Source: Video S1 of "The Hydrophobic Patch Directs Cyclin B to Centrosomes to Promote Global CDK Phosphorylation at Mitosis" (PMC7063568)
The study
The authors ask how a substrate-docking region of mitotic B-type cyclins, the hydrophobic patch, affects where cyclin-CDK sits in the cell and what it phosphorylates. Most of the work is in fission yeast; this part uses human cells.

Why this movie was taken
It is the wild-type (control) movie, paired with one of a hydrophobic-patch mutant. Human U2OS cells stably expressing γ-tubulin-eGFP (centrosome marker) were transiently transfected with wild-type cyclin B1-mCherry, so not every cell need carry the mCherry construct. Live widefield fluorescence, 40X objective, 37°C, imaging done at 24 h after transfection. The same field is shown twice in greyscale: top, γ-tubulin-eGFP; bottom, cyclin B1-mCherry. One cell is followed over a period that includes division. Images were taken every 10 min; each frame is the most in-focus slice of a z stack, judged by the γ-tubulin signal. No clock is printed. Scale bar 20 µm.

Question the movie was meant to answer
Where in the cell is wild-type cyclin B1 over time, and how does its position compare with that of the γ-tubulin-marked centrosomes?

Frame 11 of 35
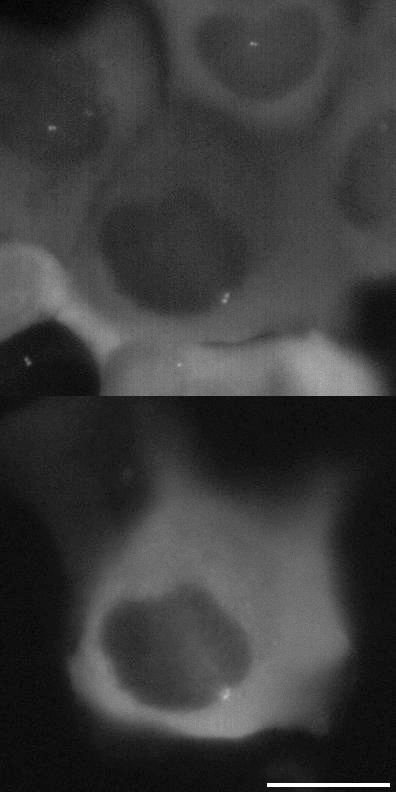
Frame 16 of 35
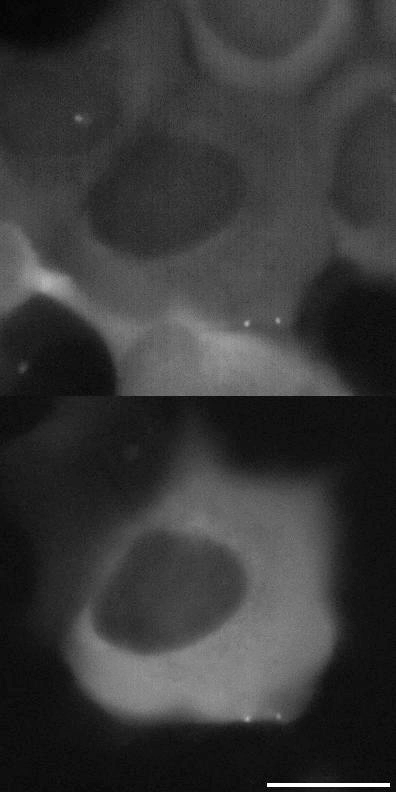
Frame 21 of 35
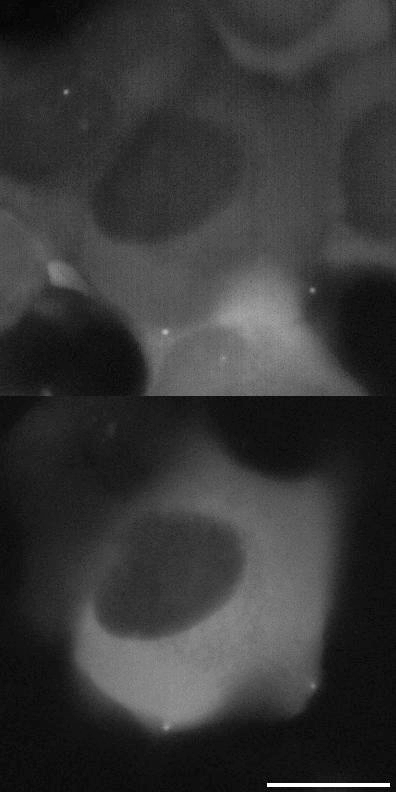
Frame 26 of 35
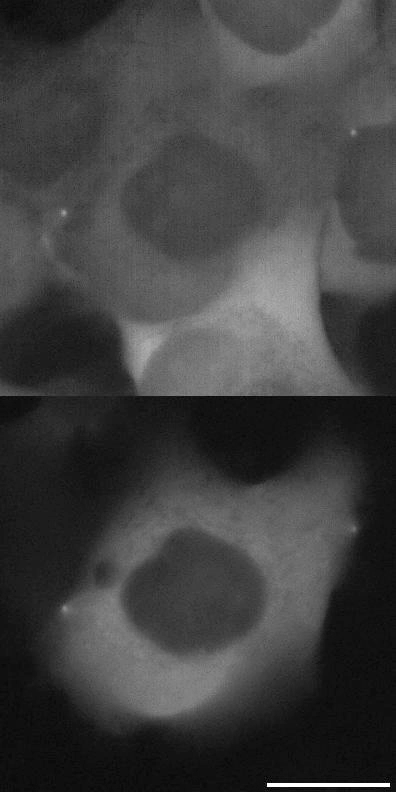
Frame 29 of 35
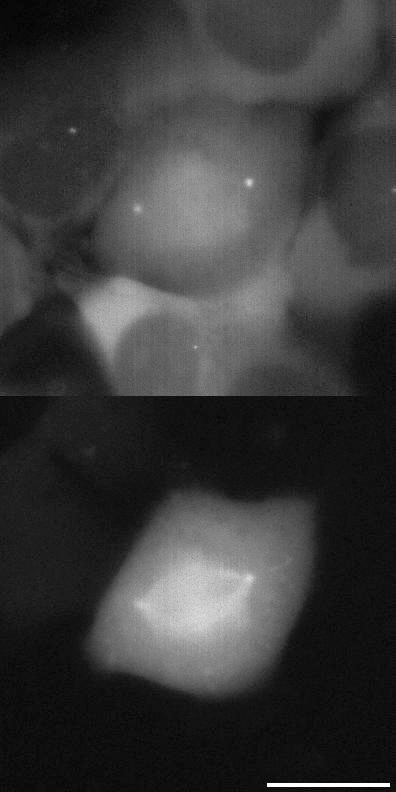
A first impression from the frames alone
Centrosomes leave the nucleus as a pair, split at the cell margin, and run around the periphery to opposite sides before mitosis. The frames show the joined γ-tubulin pair leaving the nucleus (frames 10-14), splitting at the edge (frame 16) and travelling in opposite directions along the margin to nearly 50 µm apart by frame 26, each keeping a cyclin B1 focus. In the usual prophase account the centrosomes separate along the nuclear envelope. Here separation happens well away from the nucleus, and the pair is far wider than a spindle while the nucleus still excludes cyclin B1. Cortical pulling on astral microtubules is my inference; Eg5 sliding seems less able to act over such a gap. Wild-type cyclin B1 overexpression could itself promote early splitting.

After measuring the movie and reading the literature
Centrosomes split at cell edge before mitosis
In both filmed human cancer cells, each carrying extra cyclin B1, the centrosome pair first came apart at the cell's edge and returned inward within ten minutes as cyclin B1 entered the nucleus; in only one of the two did the halves first travel along opposite edges to almost 50 µm apart.

What cannot be tested comes first: the cause. No microtubules, motors, inhibitors, z stacks or untransfected dividing cells are available, and only two dividing cells were filmed.

Published U2OS controls keep centrosomes near the nuclear envelope, about 10 µm apart when it breaks down. The wild-type cell here differs, and the pixels bear out the first reader. For 90 min the pair sat over the nucleus. It left still joined (1.0-1.5 µm) and came within about 1 µm of the cell outline by frame 14. The first clear split, 5.1 µm, was at frame 16, with both centrosomes at the edge and 15 µm or more from the nucleus. They then moved along opposite edges to 48.8 µm at frame 26; the left one was up to 3.6 µm inside at frames 23-24. Cyclin B1 foci stood above every matched rim position in 26 of 26 measurements, so these are this cell's centrosomes.

Two features are added. The nucleus moved about 11 µm the opposite way as the pair left. And as cyclin B1 entered the nucleus, spacing fell from 46.4 to 21.9 µm in one interval, with both centrosomes beside the nucleus. The split preceded entry by 120 min.

The mutant movie partly repeats this, against my first draft. Its pair is off the nucleus throughout, drifts to the cell edge, is 2.7 µm apart there at frame 11, and at frame 12 both are 10-11 µm inside as cyclin enters. So separation at the edge with inward return is 2 of 2 cells, and does not need cyclin B1 at centrosomes. The early split and long edge run are 1 of 2. The mutant pair was also 2.6 µm apart in frame 1 before re-closing.

Mechanism is inference. Opposed movement resembles dynein-depleted U2OS cells, where kinesin-1 separates nucleus and centrosomes; the return would fit a CDK1-switched dynein tether. Against this, timing is much earlier and spacing far wider than in that phenotype. Cortical pulling fits the edge path but is untested. Doubting Eg5 is unsafe: with actin disrupted, centrosomes can leave the envelope and migrate far.

The source paper does not mention the route; Figure 4C shows only the frame after the return. The nearest paper opened, PMC2850381, reports detachment after motor loss. What is left as new is edge separation without motor perturbation, in two overexpressing cells, and one edge run. I score it a new case of a known kind, worth counting in untransfected cells.

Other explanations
1. Cortical pulling on astral microtubules (first reader), ~25%. For: most foci stay about 1 µm from the outline for over 100 min; the mutant pair also separates at the edge. Against: no microtubules or motors imaged; a review argues cortical force generators are absent in early mitosis and related work finds prophase positioning independent of cortical dynein, though neither covers two hours before entry.
2. Eg5 pushing, unrestrained by actin or nucleus, ~15% as sole cause. For: with cytochalasin D one U2OS centrosome often leaves the envelope and migrates far; Eg5 contributes to detachment in BICD2-depleted cells. So the reader's doubt about Eg5 is not safe. Against: the joined pair left the nucleus before splitting.
3. Cyclin B1 overexpression, ~10% as sole cause. Splitting at the edge also occurs with a mutant cyclin that is not at centrosomes (1 of 1), so centrosomal cyclin B1 is not required for that. It could still advance timing (120 min against 10-20 min), n=1 each. Both cells overexpress a cyclin B1, so an overexpression effect in general is not excluded.
4. Passive transport by shape change, ~5% for the wild-type divergence: cell area is steady at 1440-1680 µm². Less excluded in the mutant cell, whose upper edge itself moves.
5. Neighbour or artefact, below 3% for wild type: mCherry-positive foci 26 of 26, later the spindle poles. Weaker protection in the mutant, whose foci carry no mCherry.
Two neighbours whose centrosomes are visible for long stretches keep them over the nucleus, but neither divides.

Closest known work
Nearest, PMC2850381 (opened; Splinter 2010), U2OS. Same: nucleus and centrosomes move apart before mitosis at similar nuclear speed. Differs: after dynein, BICD2 or RanBP2 loss; controls stay close to the envelope; spacing at breakdown 9.8 µm; about 1 h before. Left as new: off-nucleus pair and edge separation without motor perturbation (2 of 2 cells, both overexpressing cyclin B1), and the opposite-edge run to 48.8 µm (1 of 2).
PMC7262599 (opened; Stiff 2020), U2OS. Same: separation beyond the nuclear border, one centrosome often migrating far. Differs: cytochalasin D, CDK1-arrested, starts at the nucleus; unperturbed about 10 µm.
PMC10140047 (opened): HeLa BICD2 loss detaches centrosomes; control prophase spacing 8.8 µm; a CDK1/PLK1-switched tether.
PMC7290758 (opened): RPE1 centrosomes in G2 and prophase lie above or below the nucleus; no margin split in the passages read.
PMC10791920 (opened), PMC8014196 (opened): nuclear rather than cortical cues in prophase; no margin route in the passages read.
PMC11554571 (opened): follow-up by the group; terms searched gave no splitting passage.
PMC9030014 (abstract only): adhesion promotes centrosome separation. PMC3051818 could not be opened.

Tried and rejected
"Absent in the mutant movie" (my first draft): rejected after measuring the edge; separation at the edge repeats, the long run does not. Steepest-fall edge estimate for the mutant: rejected as biased. Neighbouring-cell centrosomes: rejected for wild type. Stage jumps: cannot produce separation. Automatic nuclear mask at f19-24: not relied on. Focus: 3D separations can only equal or exceed projected ones, but rim position in 3D is untested. All ten literature searches used; none returned a margin split without perturbation, but papers outside the open collection were not readable.

